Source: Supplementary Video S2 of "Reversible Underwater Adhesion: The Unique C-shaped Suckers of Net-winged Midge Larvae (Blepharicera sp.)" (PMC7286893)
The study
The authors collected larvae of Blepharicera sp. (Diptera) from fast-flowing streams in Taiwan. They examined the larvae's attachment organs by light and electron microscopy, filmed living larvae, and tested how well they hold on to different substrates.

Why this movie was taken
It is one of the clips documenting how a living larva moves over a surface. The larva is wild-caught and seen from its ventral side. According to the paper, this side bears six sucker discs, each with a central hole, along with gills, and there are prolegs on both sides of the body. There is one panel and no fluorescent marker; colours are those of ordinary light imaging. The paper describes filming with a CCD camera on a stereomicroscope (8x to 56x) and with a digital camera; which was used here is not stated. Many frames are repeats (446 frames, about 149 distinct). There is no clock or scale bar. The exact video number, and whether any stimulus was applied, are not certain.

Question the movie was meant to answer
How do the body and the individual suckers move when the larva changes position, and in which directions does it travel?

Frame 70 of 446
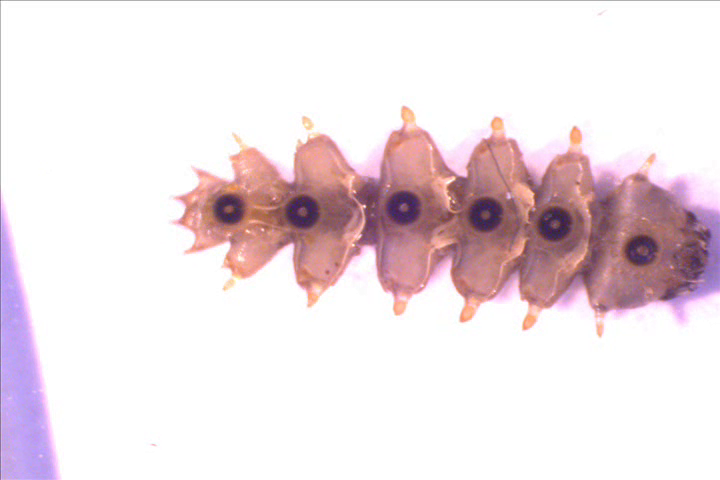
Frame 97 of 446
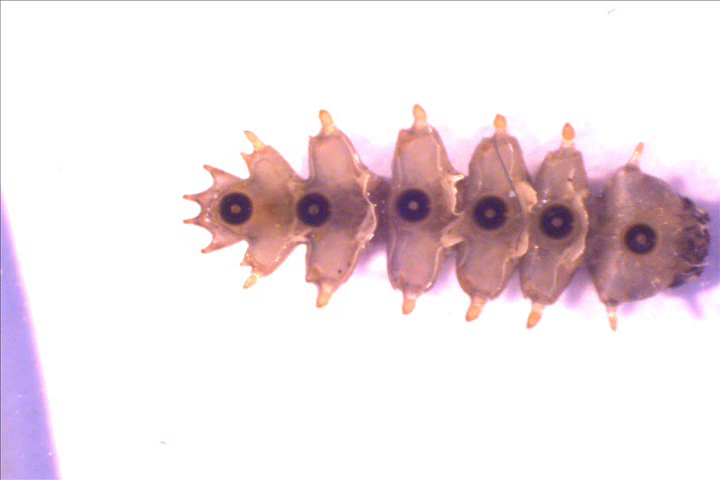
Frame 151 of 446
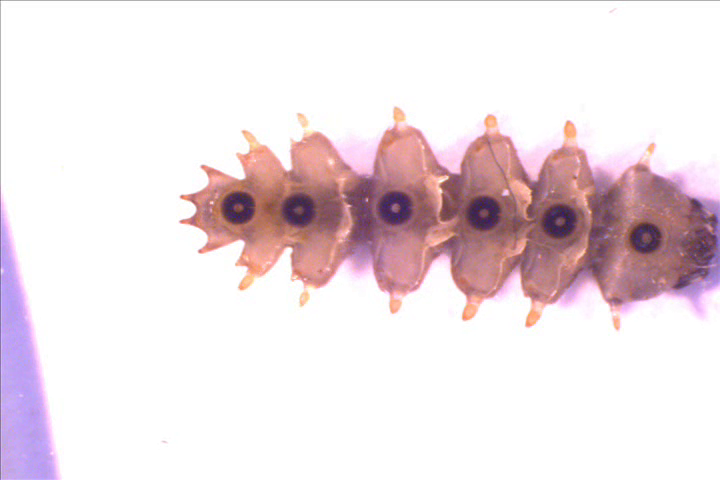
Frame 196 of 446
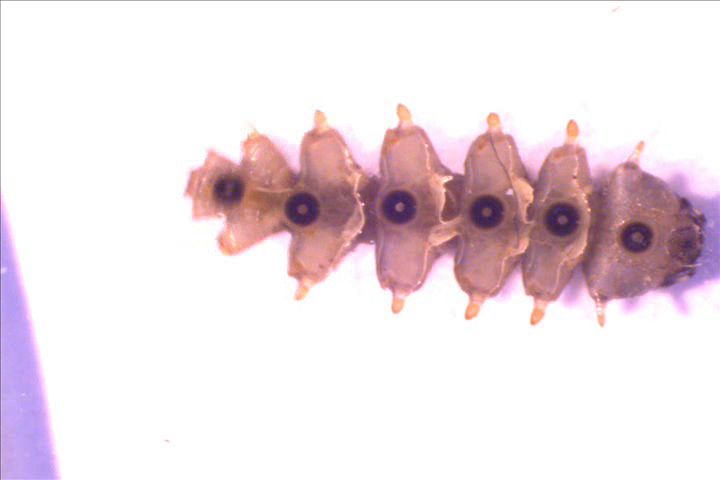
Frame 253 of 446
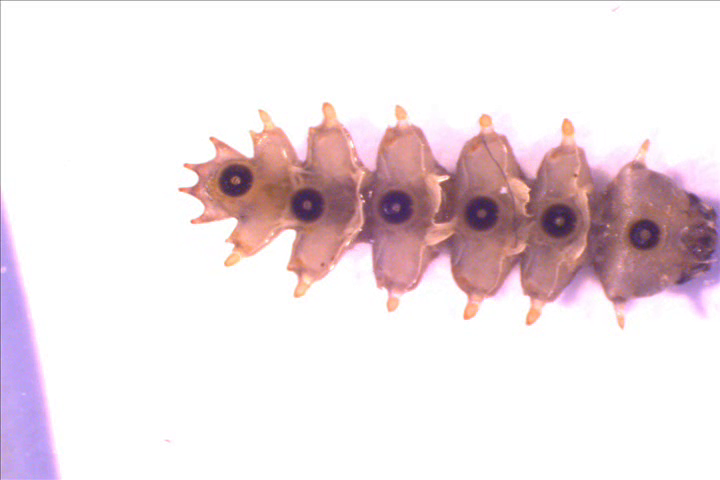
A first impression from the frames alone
The tail's next step is delayed while the head is free, as if release at one end were gated by attachment at the other. Frames: after the fifth sucker closes on the sixth, the sixth steps away within roughly 20 frames or fewer in the first two waves (about 51 to 70, and 151 to 165). In the third wave the fifth closes the gap to a similarly short distance by 267, yet the sixth stays put for about 40 frames. During this wait the head blurs, swings and replants (about 274 to 292), and the tail moves only at about 305 to 313. The similar crowding makes this a small natural comparison. Inference: crowding alone does not trigger the tail; a load or attachment signal from the front may veto release, preventing both ends from being free. With one delayed case, coincidence or a fading wave remains possible.

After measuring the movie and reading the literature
Tail pause is real; head gate not supported
In this clip a sucker-footed fly larva's tail waited once while its head swung sideways, but in an earlier step head and tail moved together, so the one long pause more likely reflects a change from backing up to turning than a safety lock.

Untested first: suction contact cannot be seen in this movie, and nobody held the head free, so the cause of the tail's pause was not tested. There is one delayed step, of three compared, in one larva.

The head is at the right, the spined tail at the left. The larva begins by walking backward, with stepping passing from front discs to rear discs; once the fifth disc crowds the sixth, the sixth steps away. The first reader saw that the third such step came late while the head was free, and proposed that attachment at the head permits release at the tail.

The delay is real. After subtracting debris drift, the tail began to move 8 and 7 file frames after the fifth disc finished in waves 1 and 2, but 41 frames after in wave 3, at gaps of 62, 59 and 61 px. Each image is repeated three times, so timing is good to about three frames.

The veto is not supported. Five of six tail steps occur while the head disc is still, but in wave 1 the two move together at frames 64-73 while neighbouring discs and debris stay put. Whole-movie overlap is 4 frames against 4.2 expected, with little statistical power. The tail also waited about 16 frames after the head stopped, and the plot in a check suggests a wait of some 25 frames before the last tail step with the head disc still. In wave 1 the head disc kept its sharpness, so it may have slid rather than released; that leaves room for a veto on full lifting only (about 6%).

The comparison also mixes movements. The first two tail steps were mainly backward and reopened the gap to 78 px. The third was 13 px sideways and left it at 63 px. It followed a swing of the head disc and a step of the second disc to one side, the tail going to the other. I favour a change toward re-orientation (about 60%), inferred from one turn. Lateral motion had begun by wave 2, and the last tail step is backward again, so the change is not clean.

In MOESM2, forward walking, 4 of 4 tail steps start 6-13 frames after the head disc stops, without overlap. This fits a gate and equally the one-disc-at-a-time wave the source describes; the test was not significant.

The source passages read name these movements but do not time the tail. Drosophila larvae widen rear contact before a headsweep, so a held rear under a free head is familiar. What remains is one timed example.

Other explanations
1. Attachment veto preventing both ends from being free (about 7%). For: 5 of 6 tail steps here and 4 of 4 in MOESM2 occur with the head disc still (MOESM2 lags after the head stops: about 6, 7, 9, 13 frames). Against: 1 of 6 overlaps (wave 1, 64-73); over the whole movie end-disc overlap is 4 distinct frames against 4.2 expected (circular-shift P 0.55); the tail waits on after the head stops; and a wait of similar kind is seen before 409 with the head disc still. Reservation: movement is not proof of lost seal. A rim glint on disc 1 from about 70 suggests loosening but is untested. A veto limited to full lifting survives.
2. Ordinary one-disc-at-a-time stepping sets the order (about 20%). For: in MOESM2 113 of 146 intervals have one disc moving and none more than two. Against: alone it does not give a 41-frame lag.
3. Fading wave or chance (about 12%). For: one delayed case of three, and variable waits. Against: an ordered head, disc 2, tail sequence.
4. Artefact of repeats, drift or focus (about 1%). Checked and not enough to explain it.

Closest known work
Nearest opened: PMC11265794 (passages). Drosophila larvae widen rear contact 0.5-1 s before a headsweep and relax it after the mouth hooks replant. Same: rear anchored while the head is free. Differs: animal, no suckers, forces measured. Left as new here: one timed tail delay in a blepharicerid, without contact data.
PMC7286893 (source, opened in part): same animal; cites Frutiger's six movement patterns including backward and re-orientation, and the two-attached rule; no timing in the passages read.
PMC8565926 (passages): blepharicerid contact imaging and notch-mediated detachment; nothing on timing between discs in the passages read.
PMC12015574 (passages): caterpillars grip with the mid-rear body while the front explores; progressive proleg lifting under a mechanical threshold, not a veto.
PMC8093632 (abstract only): leg coordination by neural exchange and load transfer; a general analogue.
Frutiger's paper was seen only as cited by the source, so it may already describe this sequence.

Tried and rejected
Against the first reader's idea: circular-shift test for avoidance between end discs, none found at four speed thresholds in the main movie (P 0.44-0.55), not significant in MOESM2 (P 0.32). With so few steps these tests have little power and are not proof of absence.
Against my reading: edge sharpness, a rough proxy for lifting, falls to about 12 for disc 1 in the wave-3 swing and at the end but stays near 14 in wave 1, so the wave-1 overlap could be low sliding rather than release. Lateral components appear before wave 3, and the last tail step is backward again.
Method limits: in MOESM2 the automatic list counted the disc-6 step at 237 twice and I count it once; that movie was not drift-corrected, though its discs stay nearly flat between steps. The wait before 409 was read from a plot, not fitted.

